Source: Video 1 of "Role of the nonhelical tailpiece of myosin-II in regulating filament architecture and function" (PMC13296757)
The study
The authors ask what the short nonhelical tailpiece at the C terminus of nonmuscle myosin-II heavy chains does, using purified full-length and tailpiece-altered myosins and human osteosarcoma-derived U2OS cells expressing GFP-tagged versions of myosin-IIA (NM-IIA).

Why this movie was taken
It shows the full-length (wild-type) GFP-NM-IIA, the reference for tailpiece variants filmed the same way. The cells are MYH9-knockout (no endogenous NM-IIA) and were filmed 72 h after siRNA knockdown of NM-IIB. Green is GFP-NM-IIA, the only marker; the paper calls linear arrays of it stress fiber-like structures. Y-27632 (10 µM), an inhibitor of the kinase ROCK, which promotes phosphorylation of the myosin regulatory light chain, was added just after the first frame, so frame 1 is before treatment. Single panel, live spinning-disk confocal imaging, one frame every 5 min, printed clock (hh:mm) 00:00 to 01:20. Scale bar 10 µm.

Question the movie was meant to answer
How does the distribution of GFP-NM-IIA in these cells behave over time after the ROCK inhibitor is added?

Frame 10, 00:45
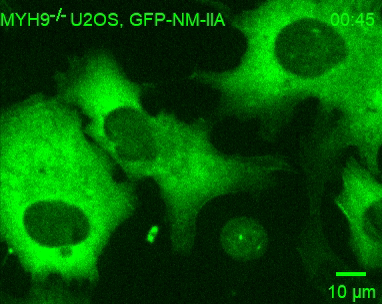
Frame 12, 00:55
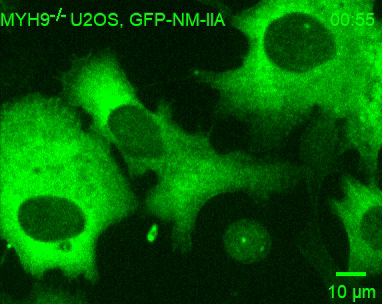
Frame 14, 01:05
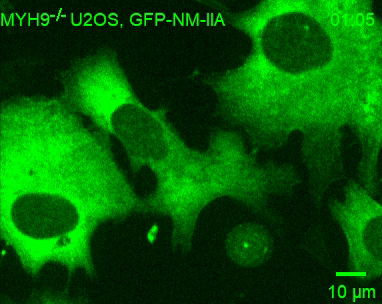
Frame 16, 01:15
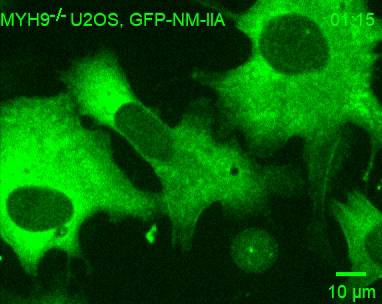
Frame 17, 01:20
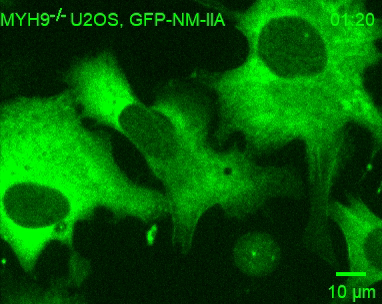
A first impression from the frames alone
A compact NM-IIA-bright spot is replaced within 5 min by a sharp myosin-free hole. Seen: a 2–3 µm bright spot stands out in otherwise diffuse cytoplasm at 01:10. At 01:15 a round dark hole lies within about 2–3 µm of the same place, and it persists at 01:20. Inference: NM-IIA may be briefly recruited around a forming or compressing macropinosome or vacuole even though ROCK is inhibited, then leave as the lumen becomes visible. If so, a small dynamic myosin pool still assembles on membranes while stress fiber-like structures cannot. Alternatives are a bright particle being engulfed, a membrane fold collapsing, or two unrelated objects.

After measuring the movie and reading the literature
One bright myosin spot, then a dark hole
Once, in one drug-treated cell, a bright 2.7 µm spot of fluorescent myosin appears in a single frame and a dark, vacuole-like hole of about the same size lies 3 µm away five minutes later, but nothing in the movie tests whether the two are one event or whether myosin was recruited to the hole.

What cannot be tested comes first. This movie has one marker, one event (1 cell, 1 of 4 movies) and five minutes between frames. It cannot show that the bright spot and dark hole are one structure, that the hole is a vacuole, or that NM-IIA was recruited to it.

What is seen is real. After the ROCK inhibitor has dispersed GFP-NM-IIA into the cytoplasm, a compact saturated spot 2.7 µm wide is present in the middle cell at 01:10 only. At 01:15 and 01:20 a round hole, 2.6 then 2.5 µm wide, holds 21-23% of the surrounding signal. Neither is there beforehand. The hole is 3.0 µm from the spot, while nearby texture moved about a pixel, and it then moves 2.3 µm inwards. 'Replaced' is therefore too strong.

Two explanations are about equally likely. In one, a ruffle or cup closed into a macropinosome-like vacuole. Size, timing and the ruffling location fit. It needs no myosin recruitment: the same cell's upper pole is as bright as the spot, so a thick fold of diffuse GFP could look the same, and summed projections are allowed by the Methods. In the other, a bright particle and a vacuole coincided. Video 3 has single-frame near-saturated particles over a cell and in bare background, without later holes, though smaller ones. A random hole in this protrusion would lie within 3 µm in 3-4% of cases, calculated after the fact.

Evidence on recruitment is mostly against. The hole's rim is no brighter than 21-32% of random sites, in a test that finds an added 15% ring in 88-94% of trials. A weaker ring, or one lost within five minutes, would be missed. A one-sided patch at 01:15, exceeded at 2.3% of random sites, is gone at 01:20. None of the three other movies repeats the pair, and none is untreated.

The paper does not report the event in the text searched or in Figs. 7, 8, 9, S1, S3 and S4. It does report NM-IIA assembly with little light-chain phosphorylation. The nearest known result is myosin II on fused secretory vesicles, whose early contraction resists 10 µM Y-27632; NMIIa foci at lipid droplets are known in U2OS. Nothing new is established. Second-scale 3D imaging with a volume marker and dextran would decide: a spot equally bright in the volume marker rules recruitment out.

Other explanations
(a) Unrelated bright particle (drifting debris or shed fragment) plus an independent vacuole, about 40%, as likely as the leading account. For: one-frame near-saturated particles occur in Video 3 over a cell and in empty background, with no later hole, and long-lived debris lies outside the cells in the main movie. Against: this spot is larger (53 px above threshold against 15 and 11); size match and nearness to the only new isolated hole. (b) Short-lived NM-IIA aggregate unrelated to membrane, about 6%: aggregates are scored in roughly 10% of GFP-NM-IIA cells (Fig. 8 C); against, gone within 5 min. (c) Lipid droplet with transient NM-IIA foci, about 5%: known in U2OS, but most droplets there are below 0.5 µm2 and this hole is about 5 µm2. (d) Engulfed bright particle becoming the hole, about 5%: no bright core is seen. (e) Transient gap through the cell or other, about 4%. A camera or codec fault alone is unlikely, since the hole persists for two frames and moves.

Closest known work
Nearest, opened: PMC4359923. Same: myosin II light chain gathers transiently on a micrometre-scale membrane compartment, non-phosphorylatable light chain is also recruited, and 10 µM Y-27632 spares early coat contraction. Differs: secretory vesicles fusing outward in alveolar cells, resolved coats, seconds. PMC5380971, opened: transient NMIIa foci between dissociating lipid droplets in U2OS; same cell line, different and smaller compartment. PMC3009604, opened: myosin IIA recruited to blebs forming macropinosomes in KSHV entry. PMC8585483, opened: myosin-II in phagocytic cup closure. PMC8355319, abstract only: ruffles seal into macropinosomes. What would be left as new: NM-IIA at a forming vacuole in a ROCK-inhibited U2OS cell, which this movie does not show. None of 8 searches returned it; the search was limited.

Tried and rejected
Full bright ring round the hole: not above random sites, with the test shown able to detect an added 15% ring at 88-94% of sites. Same event elsewhere: none in four movies. Carriage of a fixed object by cytoplasm flow: texture moves about 1 px, offset is 9 px; the frame 16-17 flow estimate was unstable and not used. My first chance figure of 0.5% was too generous; within the protrusion it is 3.2-3.8%. A looser blob detector gave too many texture hits. Spot excess against hole deficit (6,013 and -4,069) is uninformative because the spot is clipped. Small left-cell dips did not track reliably as vacuole controls.

